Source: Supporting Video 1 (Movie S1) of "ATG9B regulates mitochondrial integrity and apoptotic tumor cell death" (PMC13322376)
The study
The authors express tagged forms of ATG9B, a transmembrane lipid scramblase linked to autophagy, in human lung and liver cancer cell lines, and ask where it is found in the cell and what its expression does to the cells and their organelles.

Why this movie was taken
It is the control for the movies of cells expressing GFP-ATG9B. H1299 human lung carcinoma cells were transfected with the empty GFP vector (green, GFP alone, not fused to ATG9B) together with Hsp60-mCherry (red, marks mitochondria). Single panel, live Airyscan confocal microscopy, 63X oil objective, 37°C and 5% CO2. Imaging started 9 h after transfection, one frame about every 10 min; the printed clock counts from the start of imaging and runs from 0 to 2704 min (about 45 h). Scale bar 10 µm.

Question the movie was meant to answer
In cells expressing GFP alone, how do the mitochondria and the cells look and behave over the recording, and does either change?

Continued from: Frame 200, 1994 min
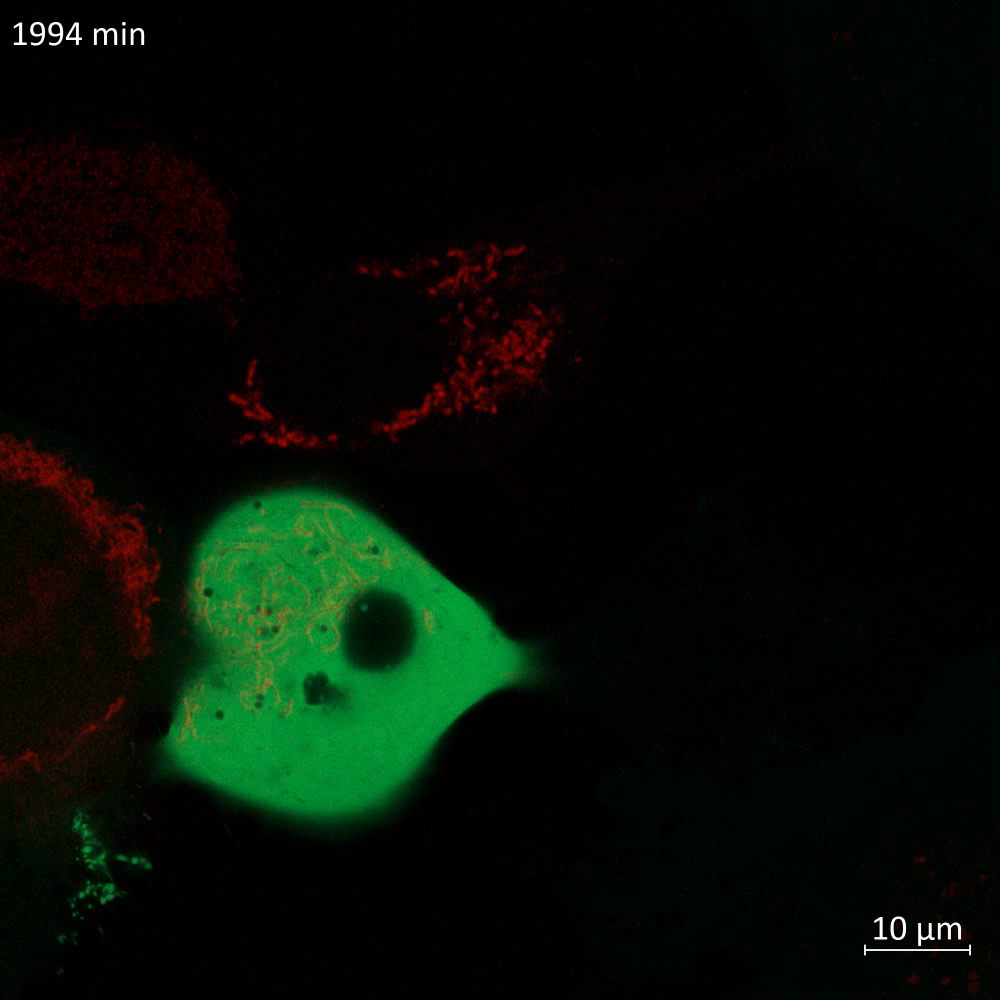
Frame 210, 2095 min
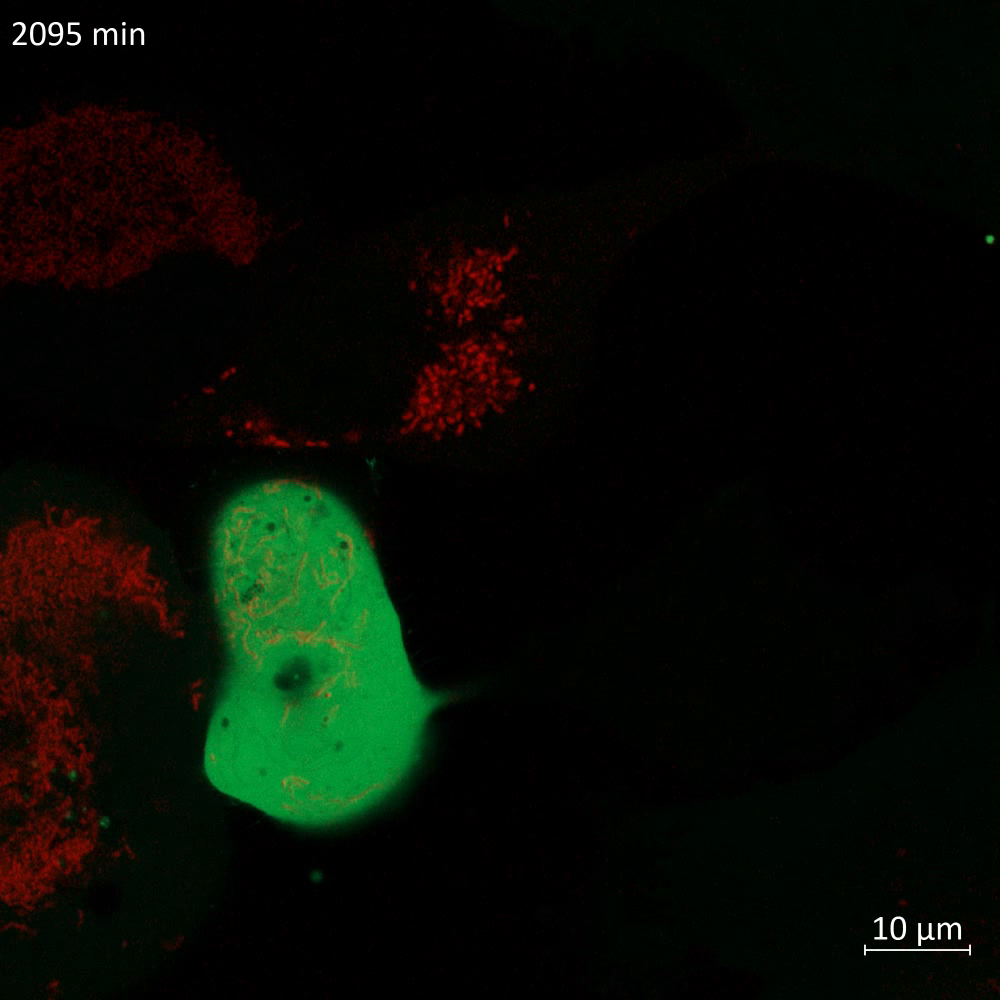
The cell releases its far corner and contracts into a narrow, bean-shaped body. The corner holds until about 2034 min, then draws in steadily, about 5 µm by 2075 min and 3–4 µm more by 2095 min, leaving a thin strand. Adhesions probably gave way under actomyosin tension.

The two clear vacuoles stay large until about 2034 min, then dwindle to one hazy compartment of about 4 µm. Fluid loss or movement out of focus could explain this. A diffuse GFP-poor patch holds Hsp60-mCherry signal at 2024–2065 min. It may be an acidic lysosome, where mCherry outlasts GFP, but mitophagy is unproven. Mitochondria stay threadlike, some now along the belly.

The strongly GFP-positive neighbour does not return and its remnants dwindle to puncta, favouring detachment or death over a focus change. The adjacent cell spreads over the vacated space, and GFP-positive puncta come to lie among its mitochondria by 2045 min, possibly engulfed remnants. That cell shows faint GFP, so "GFP-negative" was too strict.

The cell above shows its shortest, most granular mitochondria at 2065–2095 min, further favouring fission.

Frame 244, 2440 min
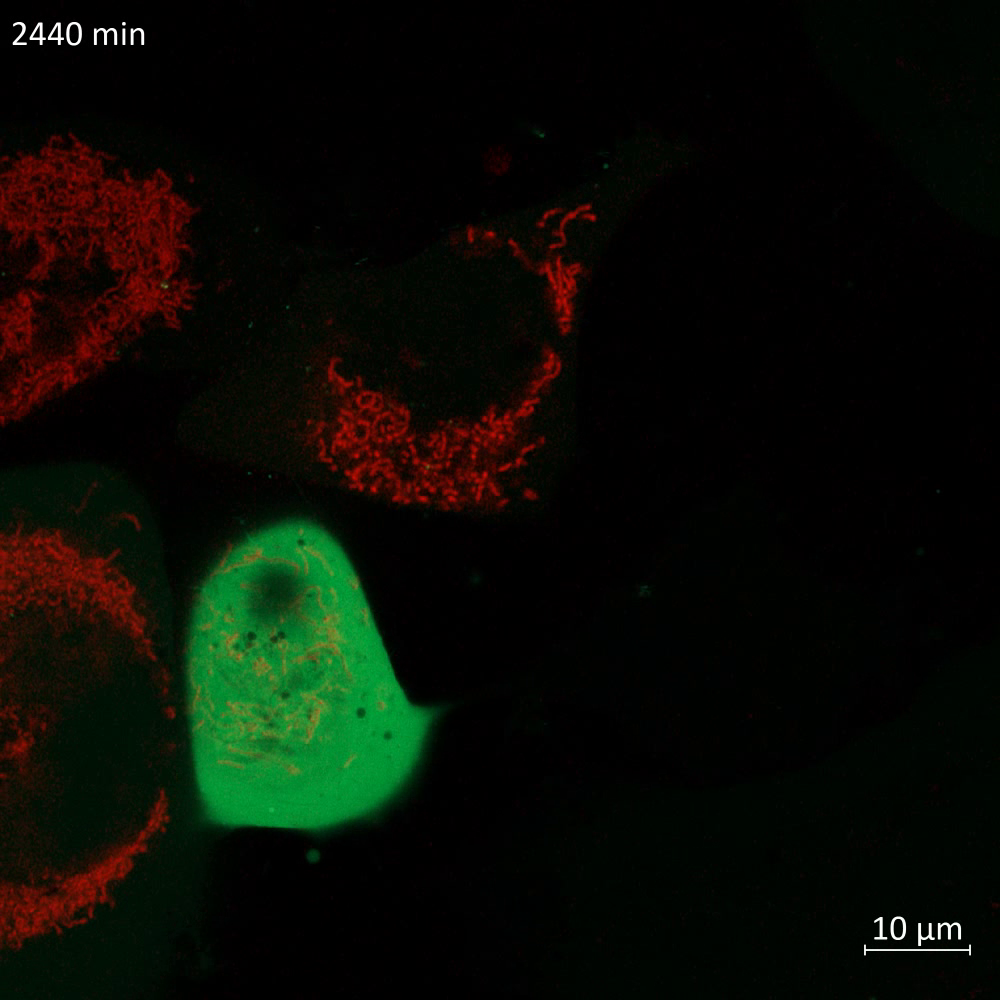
The cell loses its bean shape and settles into a compact teardrop with one persistent anchor. Its waist fills out between 2156 and 2206 min, and the side facing the weakly GFP-positive neighbour straightens as the gap narrows, probably as cytoplasm redistributes. The opposite corner stays put with its thin strand, and a mitochondrion briefly enters it, so the earlier retraction stopped short of full release.

The hazy compartment at the waist is gone by 2206 min, but another hazy GFP-poor patch forms in the upper lobe by 2267 min, comes and goes, and is about 5 µm wide by 2440 min. It is probably an out-of-plane vacuole, so vacuolation persists. Smaller GFP-excluding vesicles gather mid-cell, perhaps endolysosomes or lipid droplets. Mitochondria spread from the upper lobe into the middle, still mostly threadlike.

In the cell above, mitochondria reorganize into a perinuclear crescent by 2328 min. Short rods and rings persist, favouring fission, yet longer threads at one end show it is incomplete. GFP-positive fibres lie near this cell's apex at 2257–2288 min. At 2298–2308 min a cluster of GFP-positive puncta sits at the crescent's nearest edge, then thins to one or two. That cell has probably taken up GFP-labelled debris, though the source is not shown. Its own GFP is very faint, so high GFP is an unlikely cause of the fission.

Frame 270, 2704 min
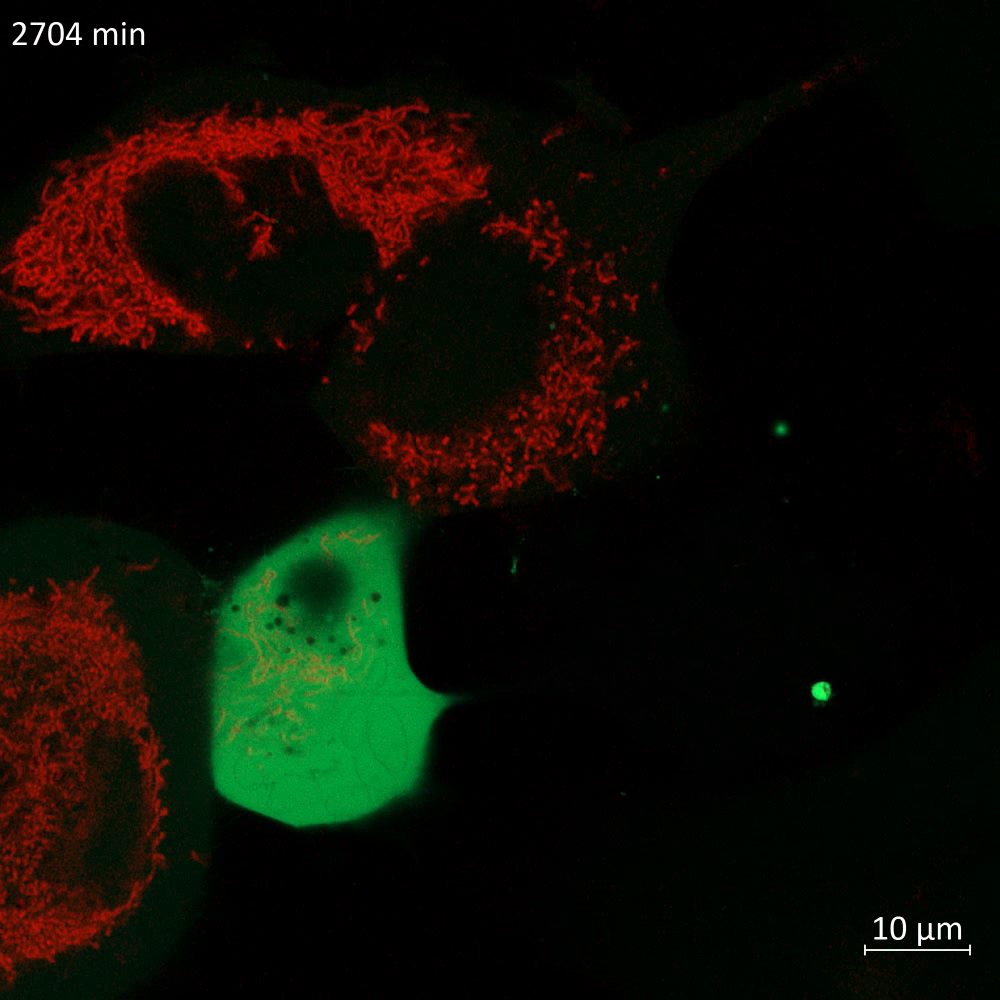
The cell ends the recording alive, anchored and still reshaping. Its apex leans toward the cell above and appears to meet its border by 2612 min, leaving a concave edge down to the persistent anchor, probably actomyosin tension between two attachments. Fine GFP-positive fibres and puncta, with an Hsp60-mCherry clump, lie near the opposite shoulder from 2602–2612 min, suggesting retraction or shed debris there. A second vacuole, about 3 µm wide, clears at that shoulder by 2612–2643 min and is gone by 2663 min, when the hazy one also dims. The hazy one returns by 2704 min, so vacuolation persists. Thin GFP-excluding curves below may be nuclear envelope folds. Mitochondria remain threadlike.

A neighbour with dense, threadlike mitochondria, some crossing its nucleus probably in a groove, advances nearly 30 µm to abut the cell above. That cell extends a long arm. Its mitochondria partly lengthen into short, curved tubules at 2541–2663 min, yet remain mostly short and granular at 2704 min. Side by side, the contrast favours real but reversible fission over sectioning, though the newcomer may have received less illumination.

Over 45 h, this GFP-only cell therefore kept diffuse GFP and an unfragmented network, but vacuolated and showed no division, so the control is viable without being static.

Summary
GFP alone fills the cytosol and nucleus and so reports cell volume, while Hsp60-mCherry outlines the mitochondrial matrix. At 0 min the H1299 cell is widely spread, with threadlike mitochondria around the nucleus and in one arm. GFP brightens as expression accumulates, about fivefold by 1672 min, then levels off and stays diffuse.

Up to about 1080 min the cell elongates, protrudes and retracts, probably through alternating actin protrusion, adhesion release and actomyosin contraction. A thinned process snaps at 220–239 min, leaving its tip behind. A side process meets a neighbour from 449 min, is drawn into a tether until about 1179 min and forms another around 1330 min, leaving a fragment there by 1420 min. Large perinuclear vacuoles appear from 989 min, then swell, divide and shrink repeatedly, with focus exaggerating some changes.

From 1431 min the arm withdraws, and the cell ends as a compact teardrop about 20 by 30 µm, against more than 80 µm long at the start. Mitochondria follow these shape changes, probably along microtubules, and remain mostly threadlike. A strongly GFP-positive, blebbing neighbour is lost between 1974 and 1994 min.

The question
The movie answers partly. In the one cell followed throughout, mitochondria change position but stay mostly threadlike without lasting fragmentation (0, 1079, 1501, 1964, 2704 min). The cell stays intact and motile, but it is not unchanged: it vacuolates (clear at 1079 and 1501 min), loses most of its area in the plane (about 1,900 µm² in view at 0 min, 670 by 1501, 500 at 2704) and is not seen to divide. Two neighbours also limit the conclusion: one probably detached or died, and the cell above shows short mitochondria at 1964, 2095 and 2704 min. A single optical plane, one fully tracked cell and no untransfected cells to compare mean that GFP, transfection and illumination effects cannot be separated. Mitochondrial shape does not report function.

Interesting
Vacuoles over 10 µm wide, some containing GFP-positive globules, form in this control. They could be swollen endolysosomes or macropinosomes, reflecting transfection or light stress; in other tumour cells, macropinosomes fuse into large LAMP1-positive vacuoles (PMC4329815). Vacuolation is certain; identity and cause are not. LAMP1 labelling, fluid-phase dextran, z-stacks and unilluminated or untransfected controls would test this.

The cell leaves a GFP- and Hsp60-mCherry-positive fragment on its neighbour at about 1420 min, which lies 2–3 µm inside that neighbour's outline by 1471–1491 min as it fades. GFP-positive puncta also appear among the mitochondria of two other neighbours (2045 and 2298 min). Elsewhere, bodies shed on retraction fibres can carry mitochondria and be engulfed by nearby cells (PMC9786993). I am confident of the fragment, less so of uptake. Co-culturing differently labelled donor and recipient cells, with a recipient membrane marker and z-stacks, would distinguish adhesion from internalization.

The cell above has mostly short mitochondria, most granular at 2065–2095 min and partly lengthened at 2541–2663 min, beside a cell with dense threads at 2704 min, although its GFP is very faint. This suggests real, partly reversible fission unrelated to high GFP, with moderate confidence; different light exposure or Hsp60-mCherry level could contribute. Three-dimensional imaging, a membrane-potential dye, Drp1 inhibition and varied light dose would test it.

